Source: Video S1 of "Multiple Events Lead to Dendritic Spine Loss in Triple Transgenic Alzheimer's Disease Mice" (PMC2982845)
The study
The authors image the cortex of living 3xTg-AD mice through an implanted cranial window with a two-photon microscope, returning to the same neurons, dendrites and spines for weeks. These mice carry mutant presenilin 1 (PS1 M146V), APP (swe) and tau (P301L), and were crossed with the YFP-H line.

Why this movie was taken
It is a time-lapse of one field in the somatosensory cortex of a 3xTg-AD mouse, aged about 13 months, to follow individual dendrites over a long period. The white signal is YFP, expressed in a subset of cortical neurons; it shows cell shape and does not report amyloid or tau. Single panel, greyscale; the paper's images are deconvolved maximum projections of z-stacks. The printed clock is in days, from 0d to 60d; the interval between sessions is not stated for this movie. Imaging began after a 21-day rest following surgery. Scale bar 10 µm.

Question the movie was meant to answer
What happens to the form of individual dendrites in this field over the 60 days?

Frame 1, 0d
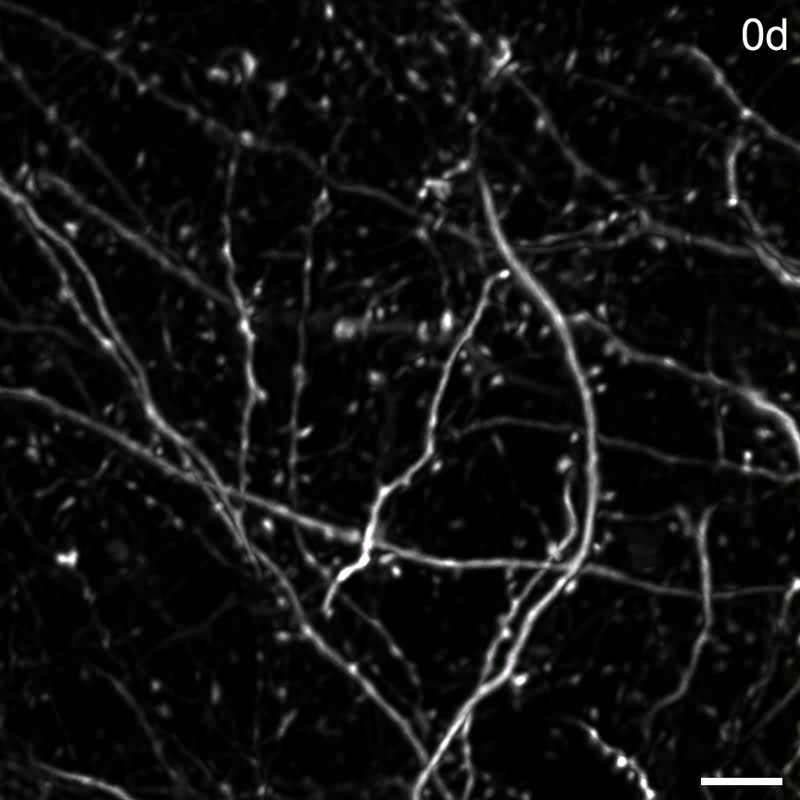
Pyramidal neurons in the somatosensory cortex, a subset of them filled with cytosolic YFP, send dendrites and axons through this field. In the YFP-H line most labelled cells are deep-layer pyramidal neurons, so the thicker processes are probably apical tuft branches, and much of the fine beaded or dotted label is probably axons and boutons. Dendrites gather excitatory input largely on spines; microtubules hold their shafts open and carry cargo, so an even calibre reflects an intact cytoskeleton and transport. In adult cortex, other work finds branches stable for months while some spines turn over.

At about 13 months, this neuron population carries mutant presenilin, APP and tau, which could strain dendrites through soluble or deposited amyloid, or through tau acting on microtubules. Following the same branches tests whether they hold their form, swell, thin or retract.

At day 0, most dendrites look structurally intact: the long central dendrite runs smoothly without breaks, and small protrusions, probably spines, flank several shafts. A few processes are uneven, with small varicosities, and some compact bright bodies lie among them; these could be boutons, neurites crossing the volume or early dystrophies. YFP cannot show whether a plaque lies nearby, and a branch ending here may simply leave the imaged depth.

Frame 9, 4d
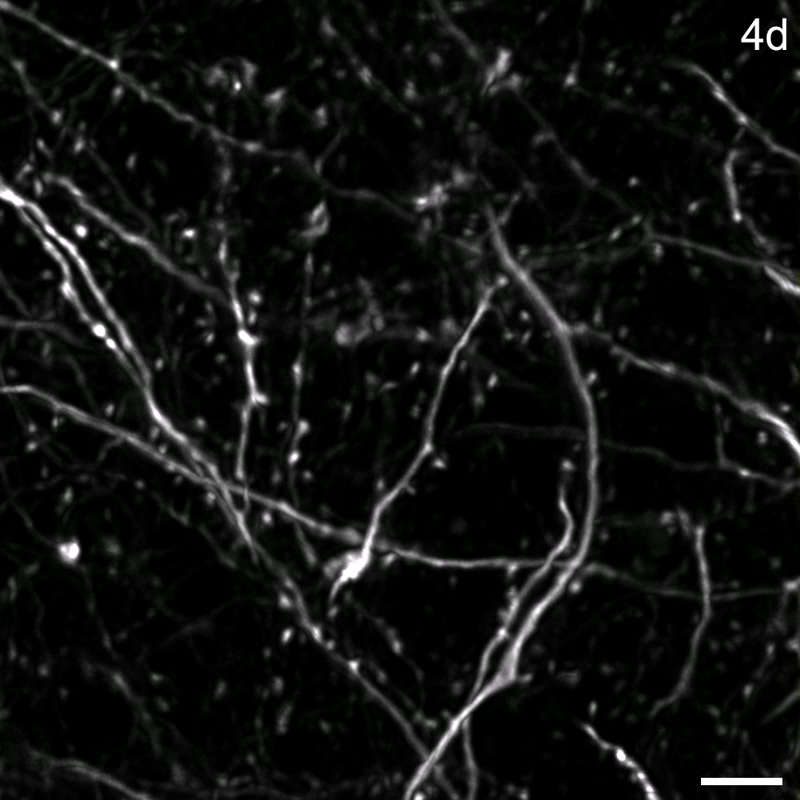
Most neurons kept their branches over these four days, but one process swelled focally. The bright, kinked process that runs down beside the central dendrite was slender near its lower end at day 0; there it now carries a bulbous enlargement, with a thin tail still continuing beyond it. Because YFP fills the cytosol, a bright bulge suggests more local volume, so this stretch has probably dilated, perhaps because organelles piled up where microtubule transport stalled. Such dystrophies are known near amyloid deposits in other work, but neither amyloid nor tau is visible here, and a second neurite overlapping in the projection could add to the apparent width.

Elsewhere, one of two parallel processes shows brighter, larger beads, and the lower central dendrite has a broader, triangular bulge where a small bright protrusion sat before. These are weaker signs, since focal depth and brightness also differ between sessions. The main shafts persist in their old courses, so damage, if this is damage, is local rather than a collapse of whole arbors.

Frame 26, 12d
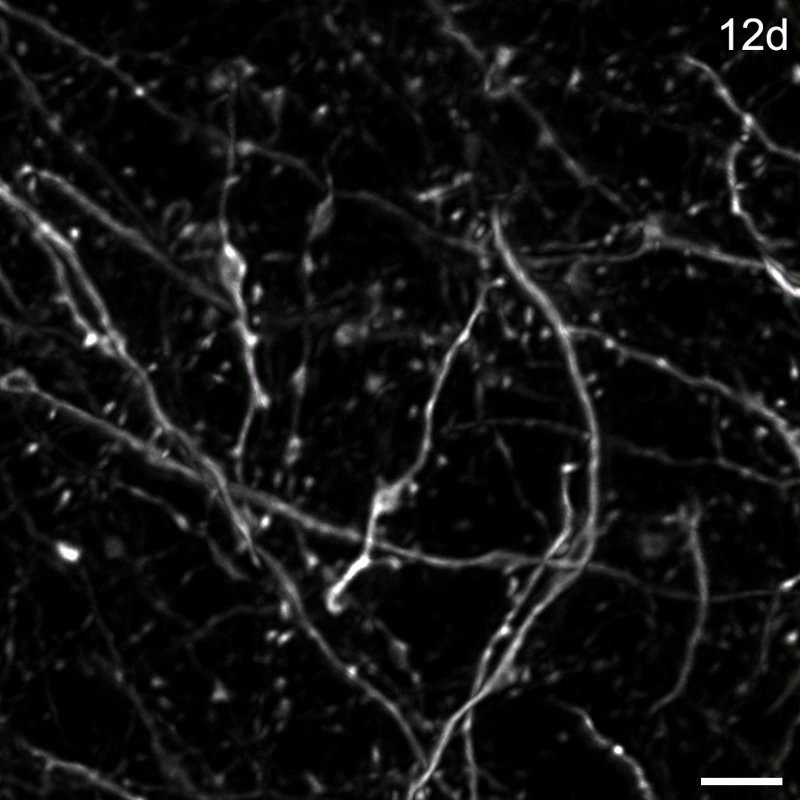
Swelling is spreading to more sites on a few neurites, and it is not fixed in place. On the kinked process, the bulb from day 4 has slimmed, the thin tail beyond it has become a thick, hooked segment with a rounded tip, and a new swelling that was present by day 8 sits higher up, at the bend. Cytosol and perhaps stalled organelles have probably redistributed within this neurite, though a bulb could also resolve in one spot while another forms independently. The rounded tip could be an end bulb, or the neurite may leave the imaged depth there.

The upright process farther to its left now has a large spindle-shaped dilation, clear only at day 12, and the thinner upright between them carries wider beads. Local transport or cytoskeletal failure would fit, but YFP cannot show the cause.

The central dendrite keeps its even shaft above its lower bend. The triangular bulge there had nearly gone by day 8, and at day 12 a fainter, broader flare lies at the same spot among small puncta. That site therefore varies without steadily enlarging, and puncta or a fine neurite overlapping the shaft could produce it.

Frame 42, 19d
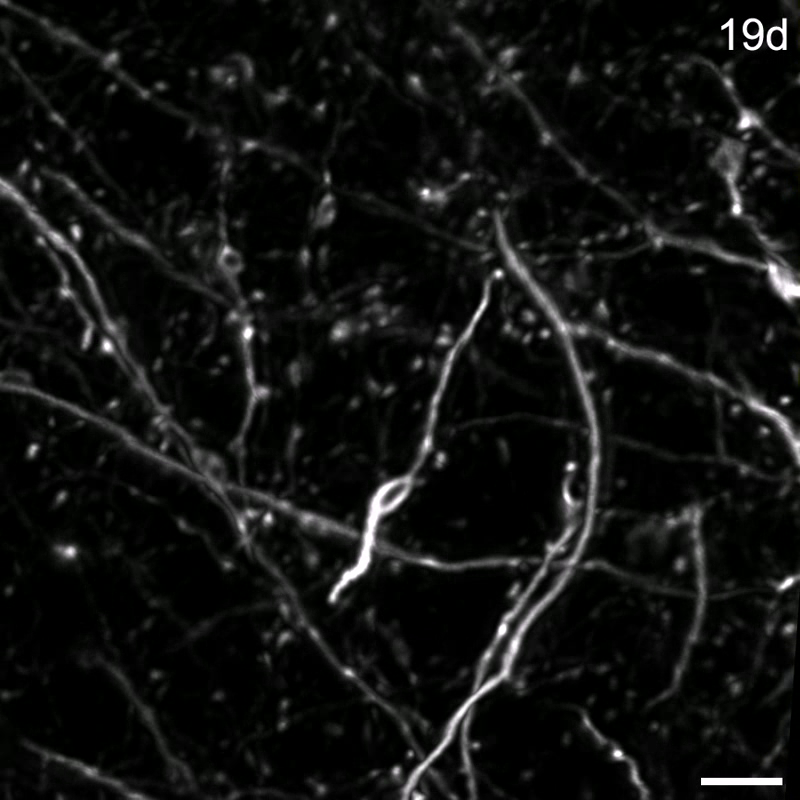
Swellings on these neurites keep remodelling, and two now look hollow. On the kinked process, the bulb at the bend already had a darker core by day 15; by day 19 it is a bright-rimmed ring, and the stretch below has become thicker and brighter. A core that excludes cytosolic YFP would fit a vacuole or packed organelles, such as stalled autophagic vesicles, with cytosol squeezed into a rim. The neurite could instead split or loop around something unlabelled, and deconvolution may sharpen the rim. Its rounded hook has given way to a tapered tip, so day 12 did not show a lasting end bulb.

The upright process's spindle dilation has shrunk to a small, dim ring, so swelling can partly reverse within a week. Meanwhile the thin branch in the upper right has gained a bulb, faint at day 15, and its link to the branch point is no longer clear; the neurite below has also swollen. The central dendrite stays even, so remodelling remains local.

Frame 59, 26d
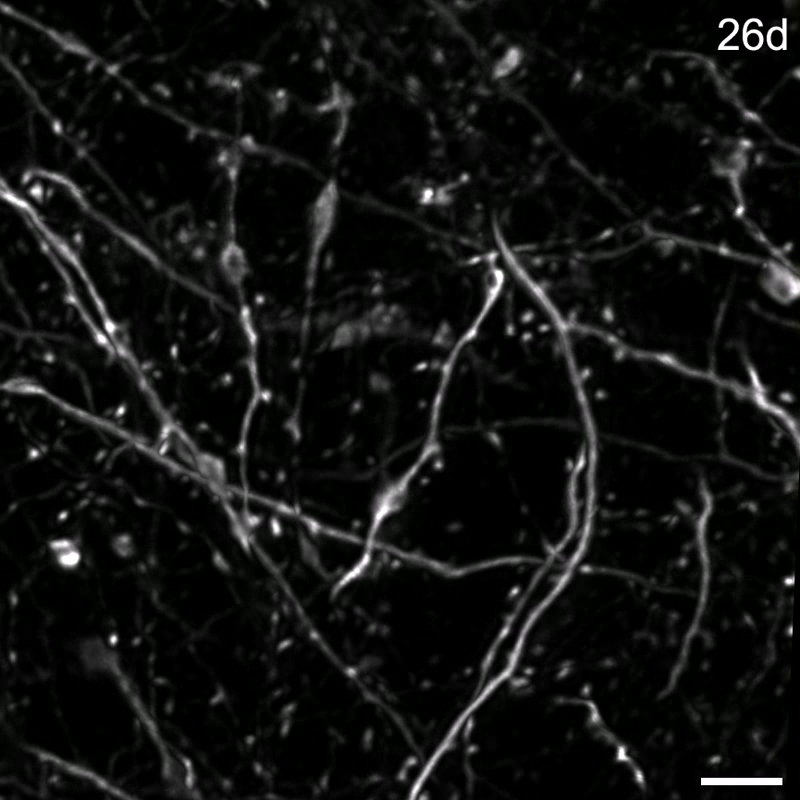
The neurites keep swelling and shrinking at recurring sites, so these dystrophies look like repeated local failures with partial recovery rather than steady degeneration. On the kinked process, the hollow ring at the bend is gone by day 22, leaving a narrower stretch with a diffuse bulge, and by day 26 a filled spindle swelling occupies the same place. That turnover weakens the idea of a loop around a fixed object and better fits internal contents that clear and reaccumulate. A small ring-like swelling has also appeared near its upper end.

The thinner upright nearest it has carried a swelling of about 2.5–3 µm near its upper end since day 4; by day 26 this has brightened and lengthened into a spindle. Its shaft, interrupted at day 19, is now traceable below, so that gap did not mean lasting loss. The other upright process, farther away, has a larger ovoid with a dim core, perhaps packed organelles. A dim bulb also caps a lower-left process.

The curled branch beside the central dendrite has straightened, while the central dendrite stays even. Nearby neurites therefore differ in vulnerability; YFP cannot say why.

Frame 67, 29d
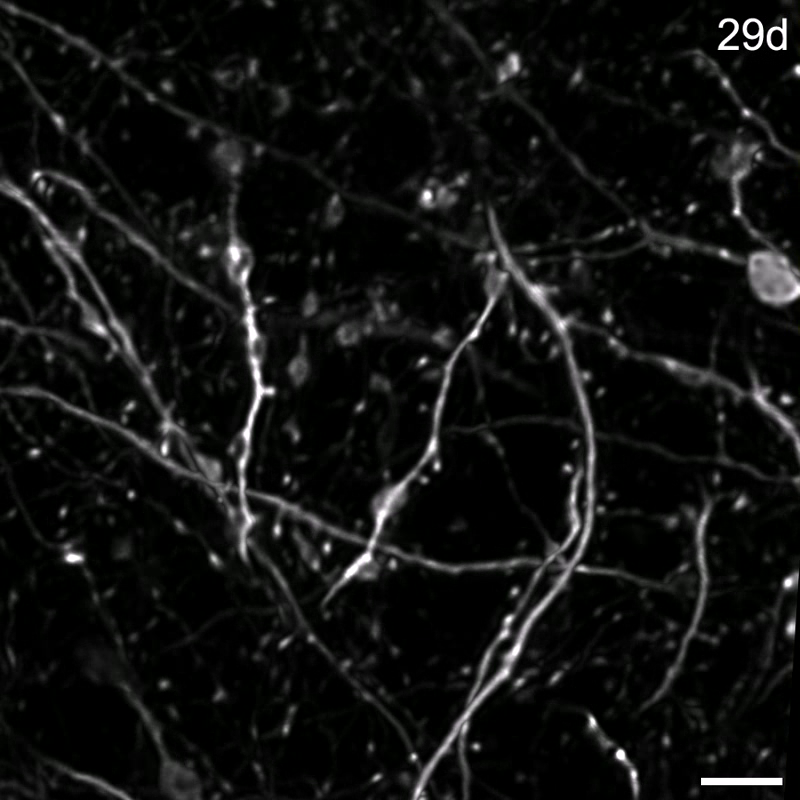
One neurite now looks broken into beads, while its neighbours go on swelling. The thin upright process nearest the kinked one had a continuous shaft and spindle dilation at day 26; by day 29 rounded bodies mark its course, with only short tapers between some of them. Fragmentation would fit cytoskeletal breakdown that pinches the shaft between swellings, but this process was interrupted at day 19 and came back, so connecting segments may be too thin or deep to see.

The next upright process has instead become thicker and brighter, with a larger dark-cored bulb and a small ring-like swelling lower down. Cytosol has probably filled this shaft around stalled contents, though depth could add brightness.

On the right, the bulb on the neurite below the thin upper-right branch has grown from roughly 4–5 to 6 µm across, while the broad cap on the thin branch itself is also about 6 µm wide. The kinked process has a new bulge near its tip, one of the left paired processes has gained a spindle, and the lower-left process now swells at its other end too. The central dendrite remains continuous and largely even, so vulnerability is still selective.

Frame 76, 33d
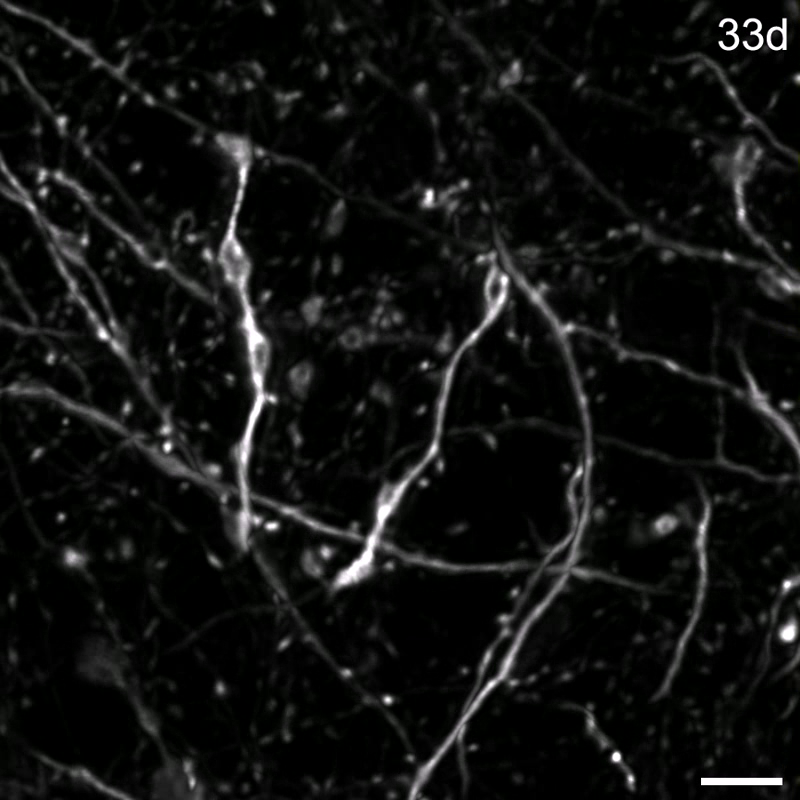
The dystrophic neurites keep remodelling, and even the largest swelling proves reversible. The roughly 6 µm bulb on the neurite below the thin upper-right branch has collapsed within four days to a small, dim, ring-like remnant. The broad cap on the thin branch close by keeps its size and brightness, so a general loss of signal does not explain the collapse. The bulb's contents have probably been cleared or moved on, or it ruptured or pinched off; a local change in depth could exaggerate the loss. A swelling on the branch leaving the central dendrite has slimmed too, and so has the spindle on the left pair.

Other sites are worsening. The kinked process now has a clearly hollow loop at its upper end, and its tip has become a thick, blunt club without the thin tail, so cytosol may be collecting at a retracting end. The upright process farther to its left has gained a second hollow spindle below the first, and its upper cap has brightened, which fits several separate blockages along one shaft. The lower-left process's end swelling has widened to about 5 µm.

The beaded process still shows no continuous shaft, which fits fragmentation, though thin links may remain. The central dendrite keeps its form.

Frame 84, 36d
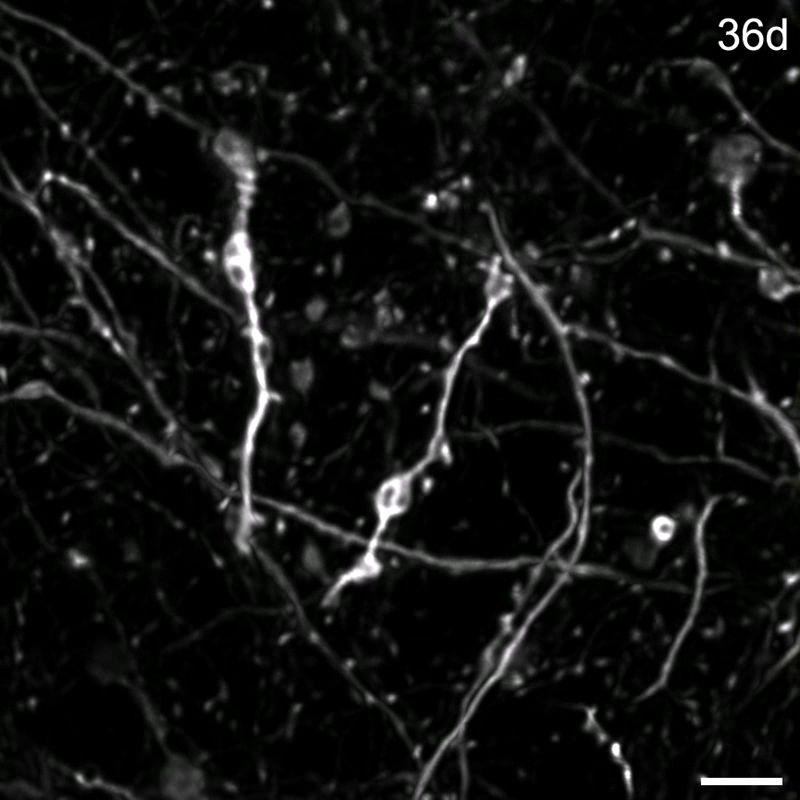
Some damaged neurites are refilling at sites that had recently emptied, which points to persistent weak spots with a turnover of days. On the right, the bulb that collapsed by day 33 has partly refilled into a bright-rimmed swelling about 3.5 µm wide, still joined to its neurite, so day 33's suggestion that it ruptured or pinched off now looks unlikely. A shift in depth could contribute. The cap on the thin branch above it has rounded up but stays about 6 µm wide, as it was at day 33, so a swelling can also last.

On the kinked process, a hollow swelling about 4 µm wide has formed again at the bend, while the upper loop has shrunk to a compact knot and the club has a thinner tail again. Cytosol and stalled organelles have probably shifted along the shaft, and the returned tail weakens the idea of a retracting end.

The upright process's cap and upper dark-cored bulb have enlarged as its lower hollow spindle shrank to a small side ring. The beaded process remains in separate bodies, and the central dendrite keeps its even shaft.

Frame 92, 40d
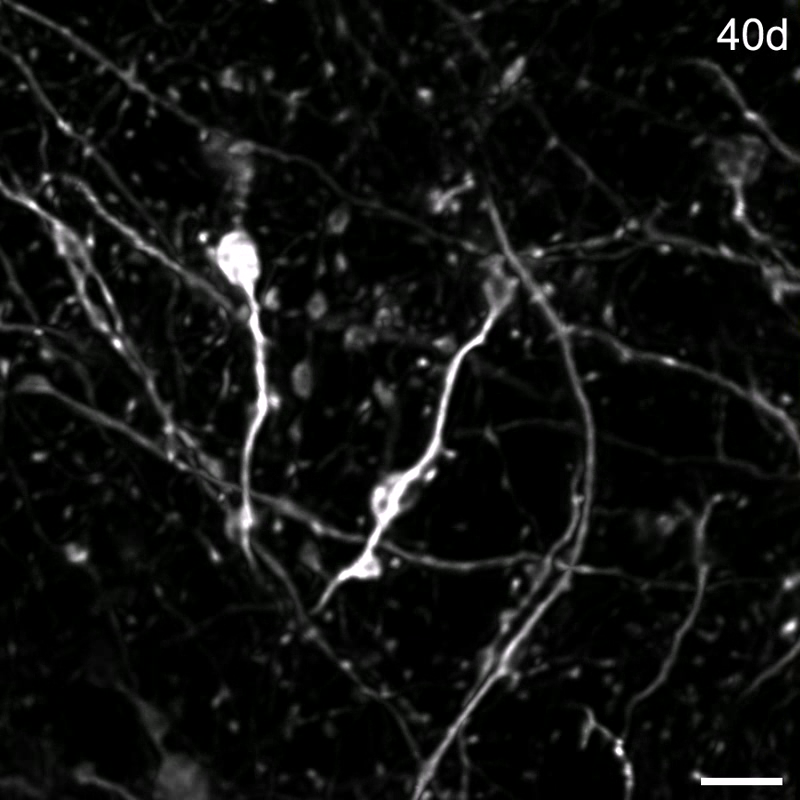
The swollen neurites keep shifting volume along their shafts, with filling in one segment beside fading in another. On the upright process, the dark-cored bulb has become a nearly solid, very bright ovoid, widening from roughly 4 to 5 µm, while the cap above it has faded and the lower side ring has gone. Its contents have probably cleared or spread, letting cytosol refill the bulb behind a persistent block, although saturation could hide a remaining core and depth could dim the cap.

On the kinked process, a bright shaft now runs straight through the bend, with dim-centred lobes beside it. The swelling there can therefore bulge to the side without severing the shaft. The upper knot has become a fainter, open-looking cup, while the tail is thinner and reaches further, again arguing against a steadily retracting end.

On the right, the thin branch's cap is dimmer and mottled, and the bulb on the neurite below has shrunk again to an irregular remnant, so its refilling did not hold. Along the beaded process, faint threads now join several of the bodies, so at least part of it is probably still connected rather than cut into fragments. The central dendrite stays even.

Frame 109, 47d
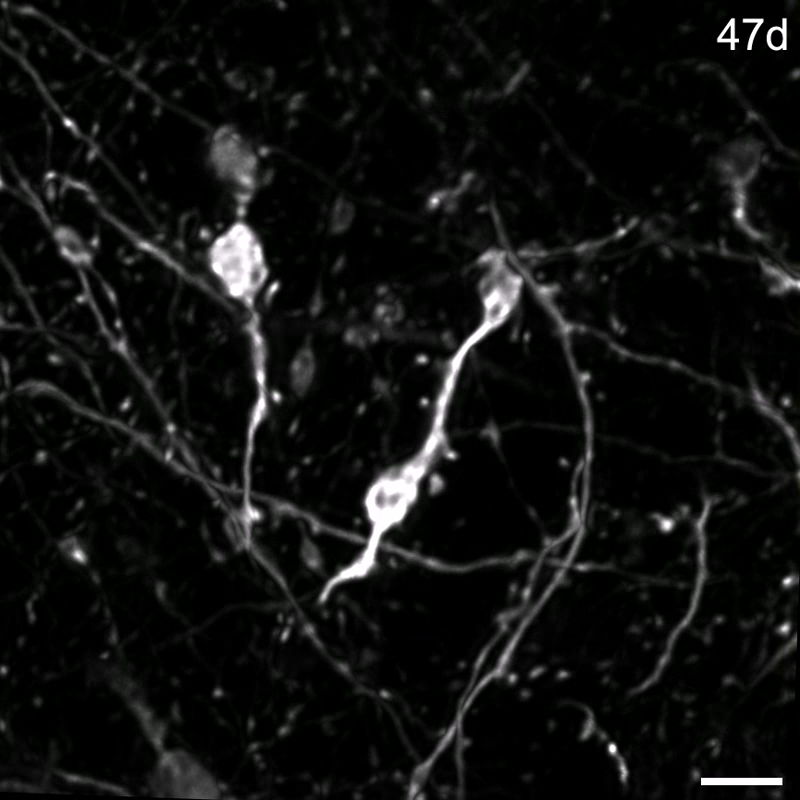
Both dystrophic neurites are storing more volume at their established weak spots. On the upright process, the bulb regained dim pockets by day 43, and by day 47 it is about 7 µm wide and mottled. Several organelle clusters or vacuoles would explain many small cytosol-poor pockets better than a single cavity; saturation may have hidden them at day 40, so the clearing I suggested then is uncertain. The cap above is again a rounded swelling, while the shaft below has dimmed, so cytosol may have shifted upward, though depth could contribute.

On the kinked process, the side lobes had become a hollow swelling by day 43, then a thick-walled bulb about 6 µm wide. The upper cup filled into a larger bulb with a small dark pocket, and the shaft between thickened, while the bulge near the tail slimmed. Transport is probably failing at several points along one neurite.

The beaded process keeps most of its bodies. Its largest has lengthened from about 4.5 to 5.5 µm and tapers into a thread, while a lower bead has shrunk, so this neurite is still remodelling and does not look lost. The central dendrite remains continuous without comparable bulbs.

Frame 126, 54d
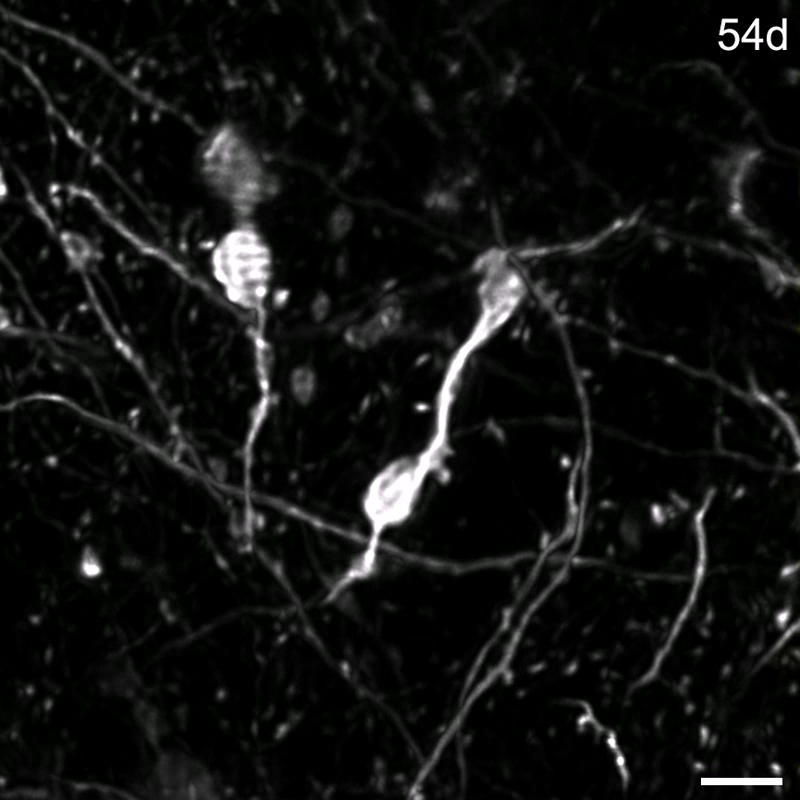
The dystrophic neurites keep most of their stored volume but go on redistributing it. On the kinked process, the lower bulb was still a ring at day 50; by day 54 it is a larger, mostly filled oval 6–7 µm wide with only narrow dark slits. The organelles or vacuoles that excluded YFP have probably shrunk or dispersed while cytosol stayed trapped. The upper bulb has lost its sharp dark pocket and now tapers into a thicker shaft, as the tail beyond the lower bulb thins and dims, which fits volume held upstream of a persistent block. A fine neurite that crosses the central dendrite beside the upper bulb has also brightened by about a third; it could be a continuation of the kinked process or a separate neurite touching it.

On the upright process, the main bulb holds at about 7 µm while the cap has widened from roughly 6 to 8–9 µm. Their regular bands probably reflect tissue motion during scanning, not internal structure.

The cap on the thin upper-right branch is still there, but as a faint smear beside a brighter curved edge, so it has changed shape without clearly emptying. The central dendrite remains continuous and unswollen.

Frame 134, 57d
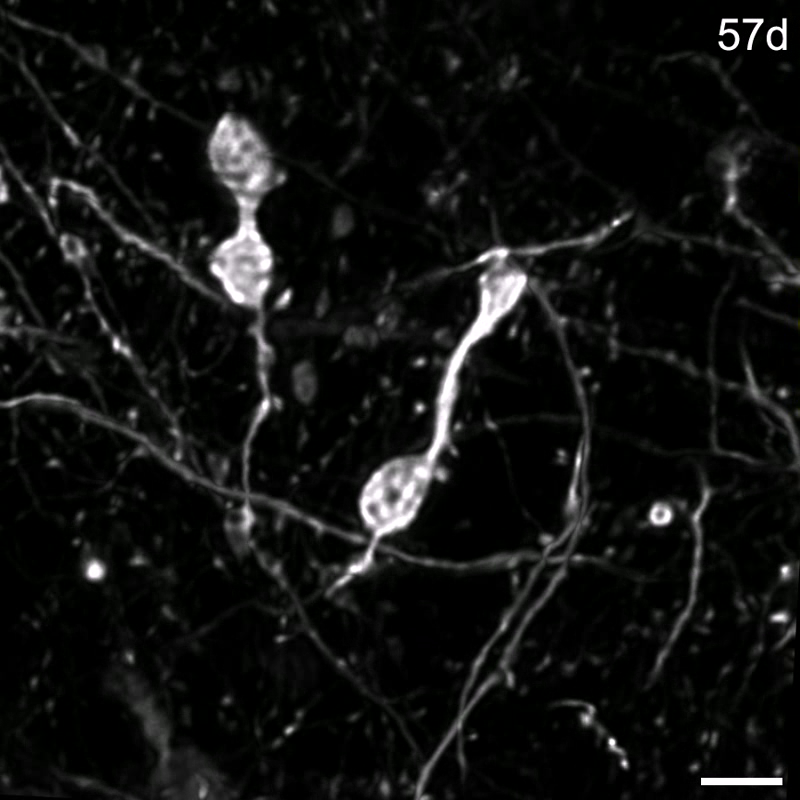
The dystrophic neurites stay heavily swollen, and their contents look partitioned again. On the kinked process, the lower bulb has enlarged slightly, to 7–8 µm, and now holds several rounded dark pockets in place of narrow slits. Clusters of organelles or vacuoles have probably reaccumulated there. Motion may have obscured them at day 54, so the dispersal I suggested then is uncertain. The upper bulb keeps its width of 5–6 µm, brightens and still tapers into the same thick shaft, so both ends gained signal together and the lower bulb did not visibly fill at the upper one's expense. The fine neurite at its top is now a bright line passing on both sides of it, so the kinked process may branch or press against another neurite there.

On the upright process, the regular bands have largely gone, supporting motion as their cause; blur probably also exaggerated the cap's width, now about 7–8 µm. The cap is mottled, and a clear neck joins it to the main bulb, so these are linked dilations of one neurite rather than separated fragments.

The thin upper-right branch keeps a faint cap, no brighter than before. The central dendrite remains continuous and unswollen.

